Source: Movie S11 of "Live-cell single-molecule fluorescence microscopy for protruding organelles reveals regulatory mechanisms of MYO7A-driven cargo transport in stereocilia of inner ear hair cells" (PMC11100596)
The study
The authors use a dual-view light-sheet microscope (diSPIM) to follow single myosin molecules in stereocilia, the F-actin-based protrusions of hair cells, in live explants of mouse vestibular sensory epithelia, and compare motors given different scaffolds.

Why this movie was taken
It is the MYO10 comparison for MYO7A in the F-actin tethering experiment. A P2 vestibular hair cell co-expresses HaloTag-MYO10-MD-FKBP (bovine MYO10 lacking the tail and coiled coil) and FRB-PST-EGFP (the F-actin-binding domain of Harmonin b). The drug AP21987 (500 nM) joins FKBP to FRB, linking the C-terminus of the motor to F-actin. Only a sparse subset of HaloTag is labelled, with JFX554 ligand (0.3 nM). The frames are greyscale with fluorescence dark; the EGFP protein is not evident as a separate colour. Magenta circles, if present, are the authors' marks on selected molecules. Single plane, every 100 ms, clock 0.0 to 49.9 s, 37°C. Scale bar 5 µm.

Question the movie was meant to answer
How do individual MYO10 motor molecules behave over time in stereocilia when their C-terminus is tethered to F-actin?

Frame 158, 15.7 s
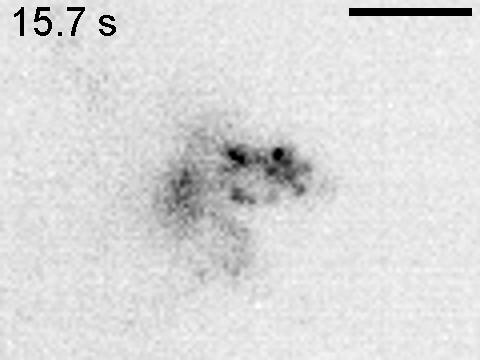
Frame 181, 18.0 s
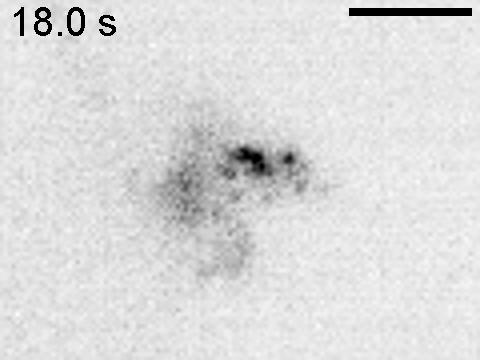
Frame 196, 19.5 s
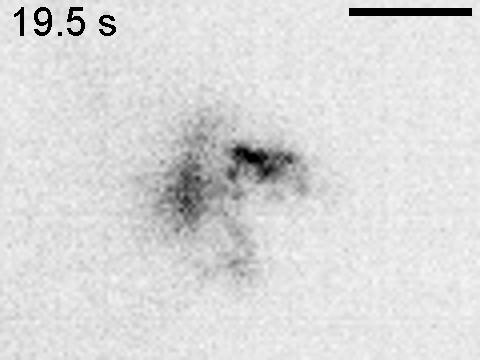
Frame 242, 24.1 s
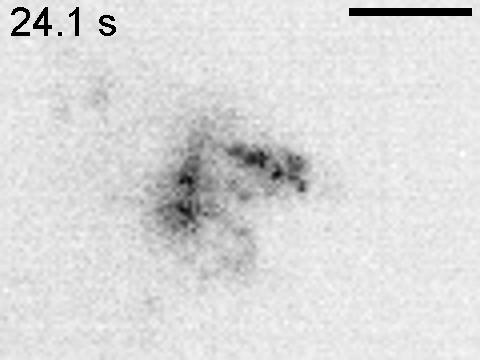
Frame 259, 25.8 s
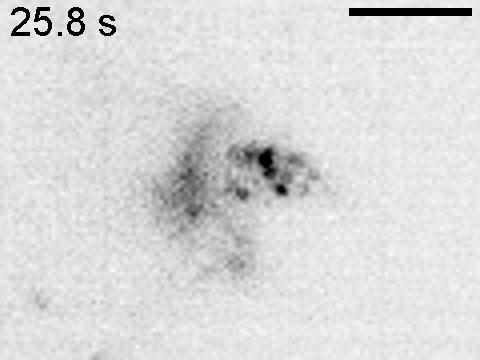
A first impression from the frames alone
MYO10 without its coiled coil makes near-micrometre runs, apparently also without the drug. Marked spots travel about 0.6-1.3 µm tipward, with bursts up to about 1.3 µm/s, within speeds reported for MYO10 in filopodia. The construct lacks the coiled coil, so a lone motor should detach between steps. The drug-coupled tether could supply the second hold, but the earlier notes describe two runs in what seems to be the drug-free movie of the same cell. Something else may therefore support processivity: small teams of motors at high expression, pairing through the fused tags, or retention by the narrow, actin-filled stereocilium. The marked spots are not proven to be single motors.

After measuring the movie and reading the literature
Coiled-coil-less MYO10 runs, already reported without drug
Two of three marked MYO10 motor fragments can be followed for 0.6 to 1.1 micrometres toward the bundle's tip, but the paper already reports such runs with and without the drug, and this file is probably its membrane-anchored movie (S9) rather than the actin-tethered one (S11).

What the pixels do not show comes first. The claim needs a tipward excess, a motor-dead or low-expression control, and a count of motors per spot. The excess was tested and not found: long runs were 16 tipward to 13 rootward and 11 to 7 in this movie, 6 to 5 in the drug-free one. Recovery of synthetic runs was 24 of 40, so a modest bias could be missed. The other tests could not be run here.

What is seen: of three circled spots, two can be followed tipward, over 0.58 µm and 1.08 µm at means of 0.39 and 0.63 µm/s. The third (0.73 µm) crosses a gap between clusters and may be a chance link. Persistence exceeds shuffled frames here and in the drug-free movie, though shuffling also removes diffusion; in media-2 it does not exceed shuffling. Drift is too small to matter.

The file itself is probably not what its caption says. The first reader noticed that the drug-free movie seemed to show the same cell. It does: lower-lobe match 0.87 against at most 0.70 in four unrelated movies, whole cell 0.63 against at most 0.28. Media-10's circled times match the drug-free row of Fig. 4e, and the drug-treated row shows a cell like this one. Media-2 shows the Fig. 5e cell at the Fig. 5e times. So the main file is probably Movie S9, with the motor anchored to the membrane, and media-2 is S11. Against this, the time panels of that Fig. 4e row could not be found in the file by eye or by template.

Runs without the drug are not a hidden contradiction. The paper says that a small number of molecules move in untreated cells, plots their velocities (2.01 ± 0.37 µm/s, n=12, against 0.72 ± 0.34 µm/s, n=23, after anchoring), marks retrograde runs, and argues that MYO10-MD can move 'even as a monomer'. The two drug-free circled runs I measured, about 1.05 and 0.63 µm/s, are slower than its plotted points, and one ends in nearly empty circles. The nearest other paper opened, PMC5077179, shows MYO10 without its coiled coil still moving in filopodia, with its membrane-binding tail present.

Retention and rebinding, diffusion with selective marking, and chance links all remain open; teams or paired tags are untested. Nothing biological is left as new.

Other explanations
1. Chance linking of separate binding events. For: 10-14 spots per frame; A crosses a gap; empty circles end the second drug-free run; media-2 does not exceed shuffle. Against: C followed for 16 frames; main and media-10 exceed local shuffle. About 50% for A and for the second drug-free run, 15% for C.
2. Diffusion in a narrow protrusion with tipward cases picked. For: 16 v 13, 11 v 7, 6 v 5; the paper marks retrograde runs (Fig. S2b). Against: tip accumulation, stronger with drug (Fig. 4c); spike-in recovery of 24 of 40 could hide a modest bias. About 35% for any given run.
3. Small teams or tag-mediated pairs. For: crowded bundle, uneven brightness. Against: nothing direct; sparse labelling hides unlabelled partners. Untested, about 10%.
4. Drift or bundle sway. Against: apparent shift 2.3 px at most v 31 px for C. Under 3%.
5. A lone monomer moving without scaffold: the authors' inference for the drug-free state. Neither shown nor excluded by the pixels.
Percentages overlap: rivals differ by run.

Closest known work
PMC11100596 (source, opened): same cell and same claim, drug-free and drug-treated runs plotted, monomer reading offered; teams and pairing not tested.
PMC5077179 (opened): MYO10 without the SAH/coiled coil (Δ1) or without the distal SAH and coiled coil (Δ2) still moves tipward in HeLa filopodia, 1.4 µm/s on kymographs, with 45% and 27% of objects in the moving population. Same: no coiled coil needed. Differs: membrane-binding tail kept; filopodia, not stereocilia.
Abstracts only, not opened: PMC10790087 (coiled-coil mutant and HMM), PMC5346999 (tail-truncated HMM without artificial dimerisation), PMC11527427 (hundreds of MYO10 per filopodium).
Left as new: nothing biological; only the probable caption mismatch of this file.

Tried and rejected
Automatic search for tipward bias: none in 3 of 3 MYO10 movies. Template search for the Fig. 4e drug-treated panels in the main movie: no convincing match. Whole-frame correlation did not tell cells apart (0.72-0.82 for all) and was replaced by high-passed template matching (a first attempt, a check, printed nothing). Bleach-step counting not attempted: crowded spots, early saturation, display scaling and circle overlays. Sandbox folders I had not opened were not used.

